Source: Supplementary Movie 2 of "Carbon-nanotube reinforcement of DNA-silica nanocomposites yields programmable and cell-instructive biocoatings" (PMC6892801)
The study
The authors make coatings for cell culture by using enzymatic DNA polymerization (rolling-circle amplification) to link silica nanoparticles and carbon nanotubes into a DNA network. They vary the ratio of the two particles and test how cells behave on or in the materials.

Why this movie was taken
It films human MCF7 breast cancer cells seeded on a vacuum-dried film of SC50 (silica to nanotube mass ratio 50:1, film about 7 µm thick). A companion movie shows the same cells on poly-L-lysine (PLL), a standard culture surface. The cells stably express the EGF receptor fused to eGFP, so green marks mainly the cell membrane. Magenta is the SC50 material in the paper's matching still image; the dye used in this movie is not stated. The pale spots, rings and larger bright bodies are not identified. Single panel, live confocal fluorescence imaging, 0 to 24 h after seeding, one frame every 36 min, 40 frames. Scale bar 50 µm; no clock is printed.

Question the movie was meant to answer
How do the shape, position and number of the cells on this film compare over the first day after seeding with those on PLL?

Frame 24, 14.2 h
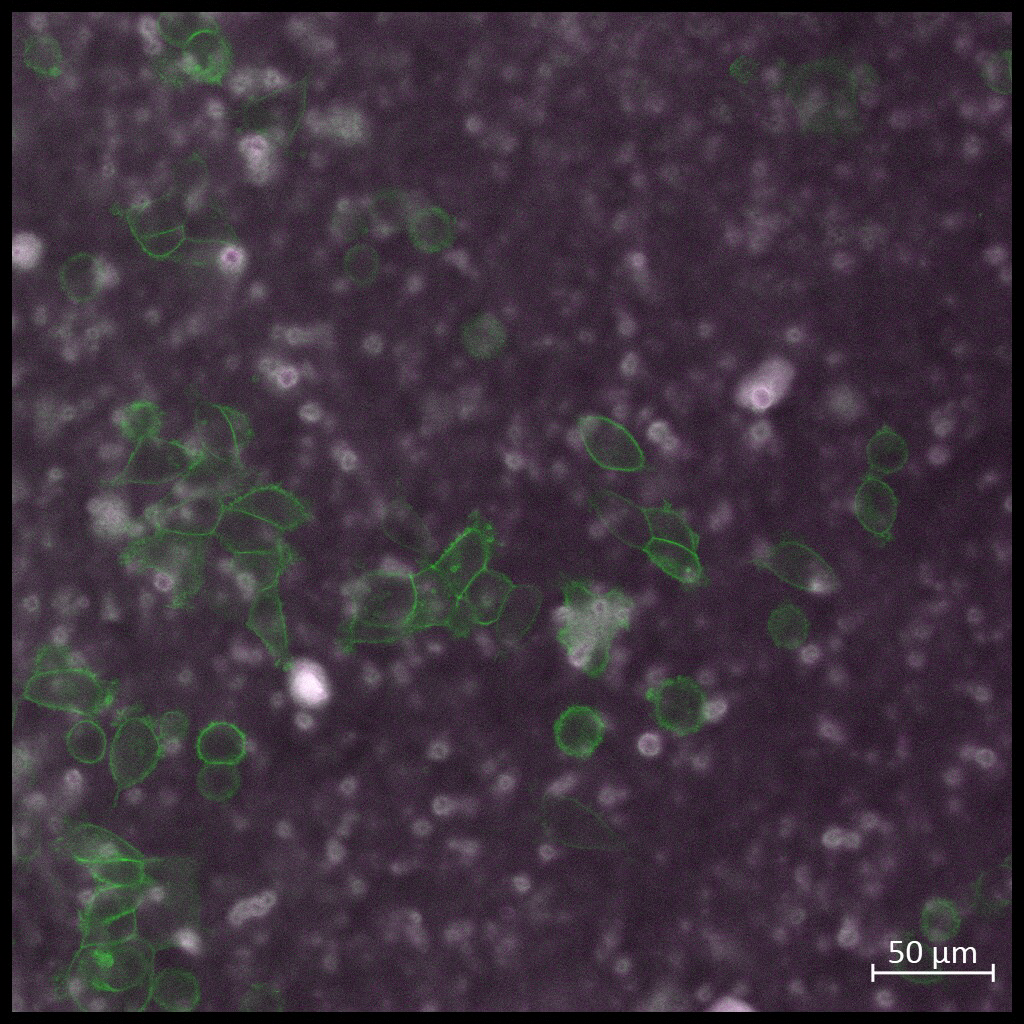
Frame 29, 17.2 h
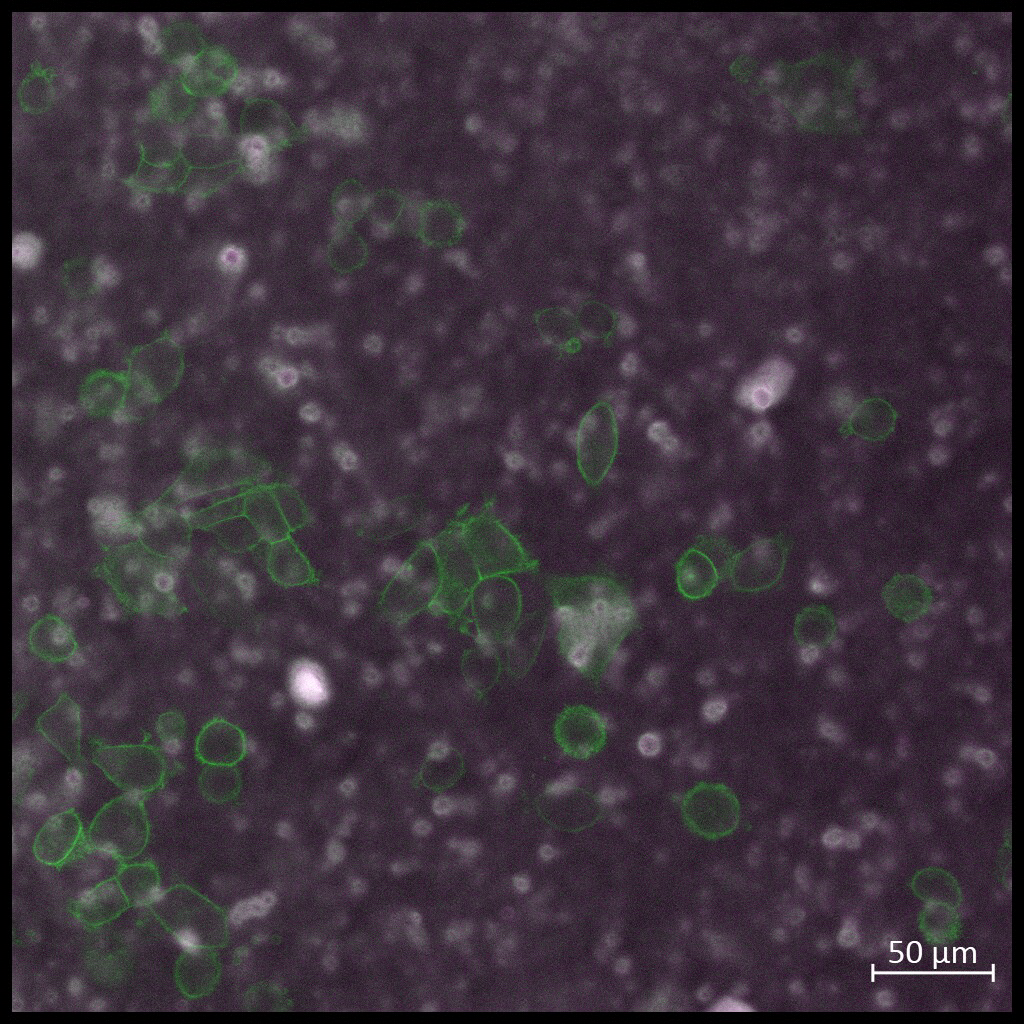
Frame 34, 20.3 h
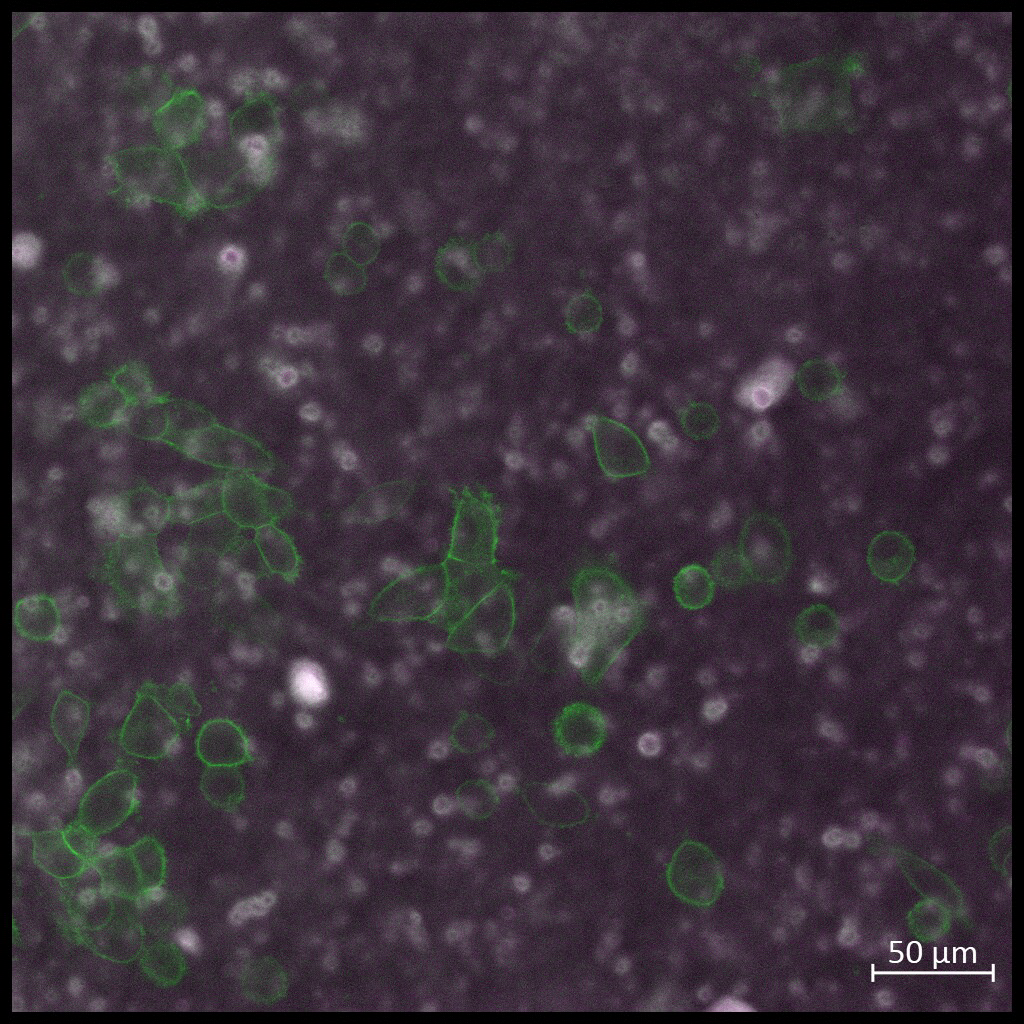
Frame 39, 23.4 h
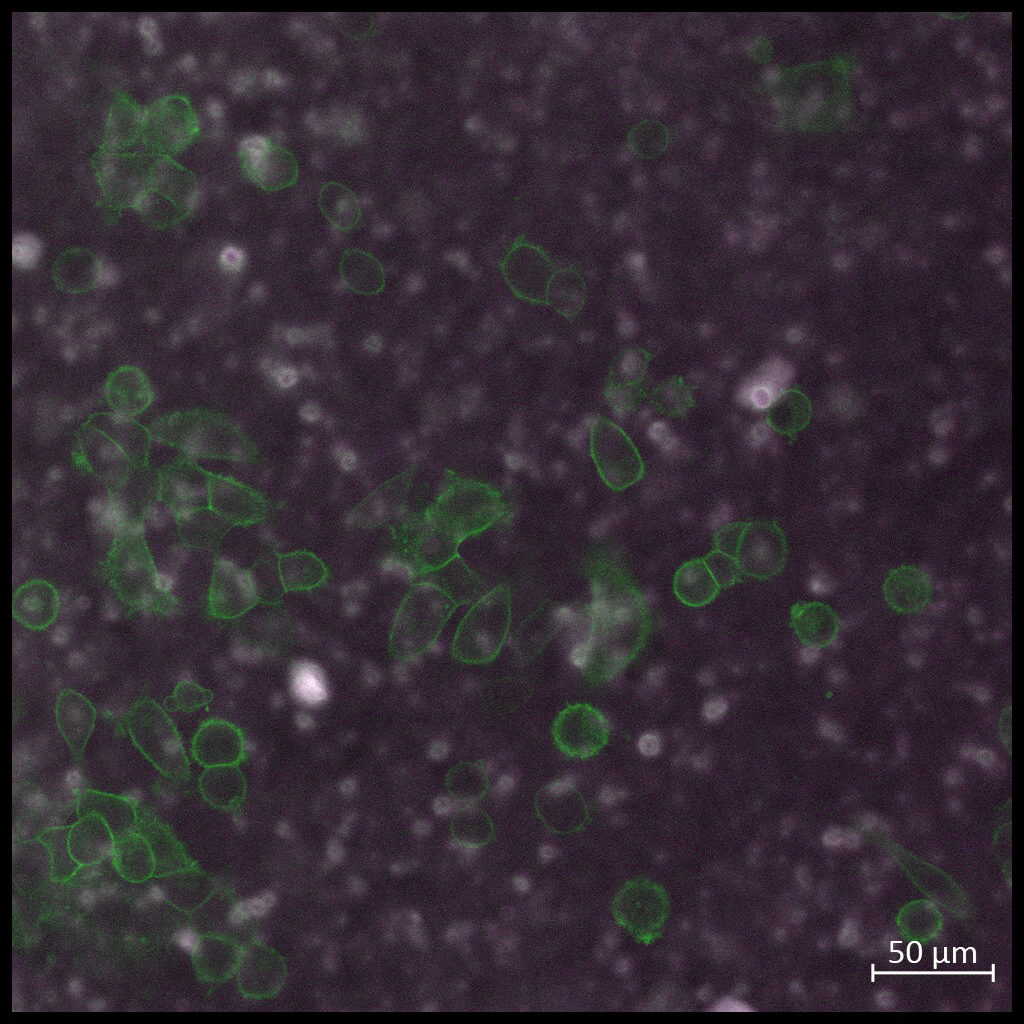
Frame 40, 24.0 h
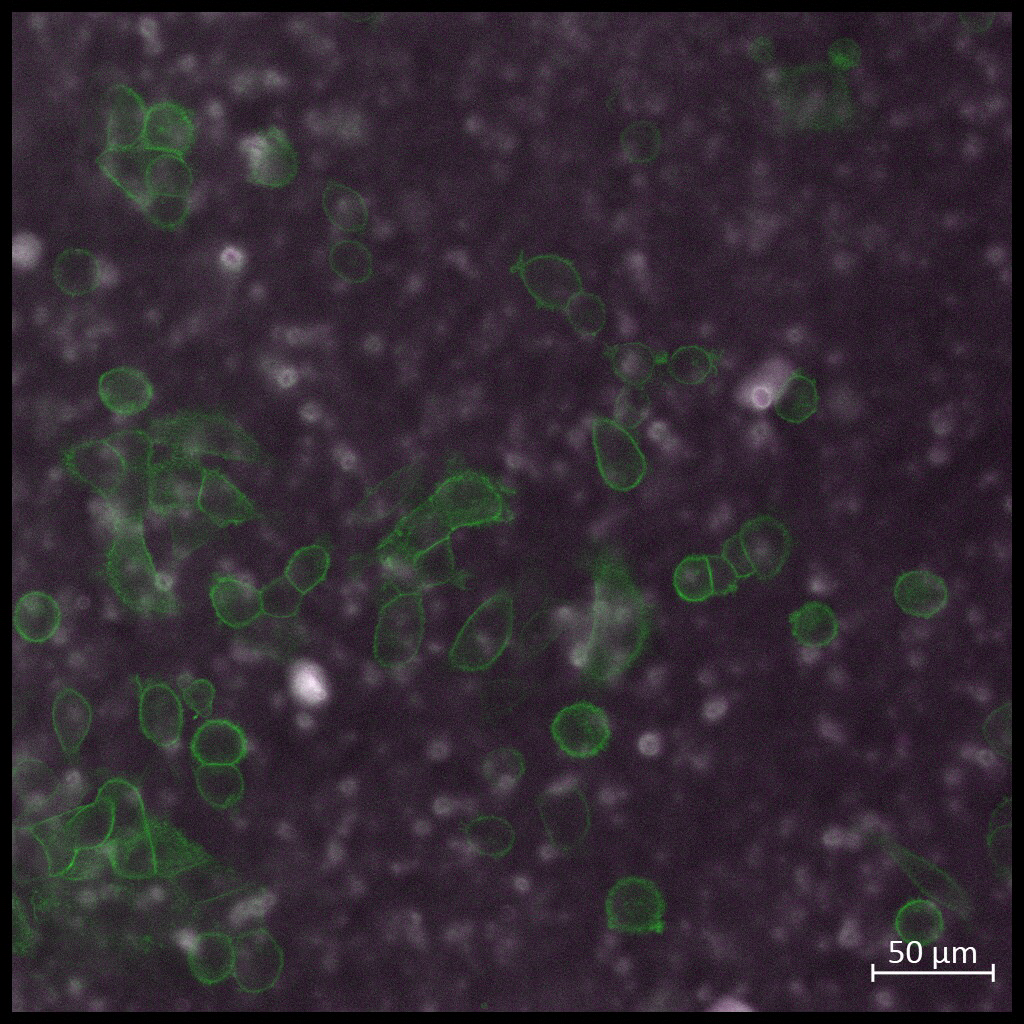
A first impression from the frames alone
A moving neighbour pulls a round cell into a teardrop, which then recovers. In the frames, a contact present at 20.9 h is still drawn out as a point at 21.5 h while the neighbour moves off, and the cell is round by 22.2 h. Its border with the lower pair member survives. This is an unplanned pull test: a new contact bears load within about an hour but fails before the older pair contact does. The molecules involved, possibly E-cadherin or a membrane tether, are not shown.

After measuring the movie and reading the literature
A departing cell briefly stretches its round neighbour
Twice in one day-long movie, a moving breast cancer cell touched one member of a round pair and that member was drawn out to a point toward it, then was nearly round again once the contact was lost, while the two pair members stayed joined.

What this movie cannot show comes first: frames are 36 min apart in one plane, with no force, actin or cadherin signal. Pulling is an inference, and the PLL comparison is weak because my automatic search found only one of the two known events.

What is seen is clear. A pair of round MCF7 cells stays nearly still on the SC50 film. At 20.3 h the upper member is round apart from a small corner on its far side. At 20.9 h a spread neighbour meets its left side and the cell comes to a point there. At 21.5 h the neighbour's edge has moved back about 10 µm by eye, a narrow neck still joins them, and the cell is more stretched. At 22.2 h the gap is empty and the cell is nearly round. Its radius toward the neighbour runs 8.9, 13.4, 15.6, 10.8 µm. It stays slightly long, 10.2-11.1 µm, to the end.

The first reader missed an earlier event. At about 17.8 h a neighbour touches the lower member; 0.6 h later that cell is pointed at it (13.3 µm) with a thin strand between them; by 19.1 h the strand is gone and the cell is round.

So there are two clear events in one pair. Another cell's signal joined the pair's in four episodes; the other two, both faint, gave no clear point. Small points also occur without contact. An own protrusion that met the neighbour is thus not excluded, but both large points occurred while joined, aimed at the neighbour and moved the whole cell body, which favours stretching.

The statement that the new contact fails before the old one is correct as a sequence, twice. It does not rank strengths. In each event the untouched partner hardly moved, and the pull was roughly sideways to the wider pair border, so that border may have carried little load.

The source paper uses the movie only for general agility; its figures of this experiment show stills and counts. Its focal-adhesion stain fits better grip on SC50, but that link is mine. The nearest work, PMC8694416, separates a 1 h contact and then an 18 h one with pipettes; PMC4398973 describes tension and recoil in colliding cells. What is left is a clear, small, unplanned example of a known behaviour. Minute-scale 3D imaging with actin and E-cadherin markers, E-cadherin blocking and a count of all encounters would test it.

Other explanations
1. Own protrusion that met the neighbour and then retracted (about 0.15). For: small points without contact in frames 29 and 34; joining without a clear point in 26 and 39-40. Against: the two large points occur only while joined, aim at the neighbour, and involve a whole-body shift of about 2.6-3.4 µm. At 36 min this is not excluded.
2. Point anchored on the film spot near (172,745) (about 0.03). Against: in frame 36 the neck passes below the spot and ends on the neighbour.
3. Membrane strand or retraction fibre left by the neighbour, with no pull on the body (about 0.02 as the whole explanation). It may be what the thin strands in 31 and 36 are, but it does not move the body.
4. Focus, overlap or drift (under 0.01). Against: fixed film spots, steady partner cell, near-steady area.

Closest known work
Nearest opened: PMC8694416, the pillar-pipette assay: two 18 h doublets joined by a 1 h contact are pulled in series; that contact is separated first, then the 18 h doublet. Same: a young contact parts while an older one stays. Differs: S180 cells with engineered cadherins, pipette, measured force. Left as new: only that a moving cell in ordinary culture appears to do the pulling, on this film, in 2 events.
PMC4398973 (opened): colliding Drosophila hemocytes adhere transiently, build tension and recoil on separation; quotes Abercrombie and Heaysman 1953 on adhering cells pulling on each other and releasing elastic tension. Same principle, different cells, both motile, seconds to minutes.
PMC6481720 (opened): shear on suspended doublets; related method.
PMC5988567 (abstract only): adhesive forces in neural crest collisions.

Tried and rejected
Isolated round cell as control by polar fit: bad start point, not used. First census found neither known event, null discarded. Second census found event A (ratio 1.45, the strongest in the main movie) and missed event B; on PLL 17 small shape changes, ratio up to 1.35, the 12 largest viewed and none a teardrop: weak evidence only. In a check the outlines of frames 14-24 are not used: the upper fit is caught by the film spot at 0° and the lower fit by the mask edge; the 'nearest other' gap is often debris above the pair. Neighbour identity was not tracked, so I no longer say one cell did both; its 10 µm retreat in event B is read by eye. My first wording, 'round again', was too strong and is now 'nearly round'.

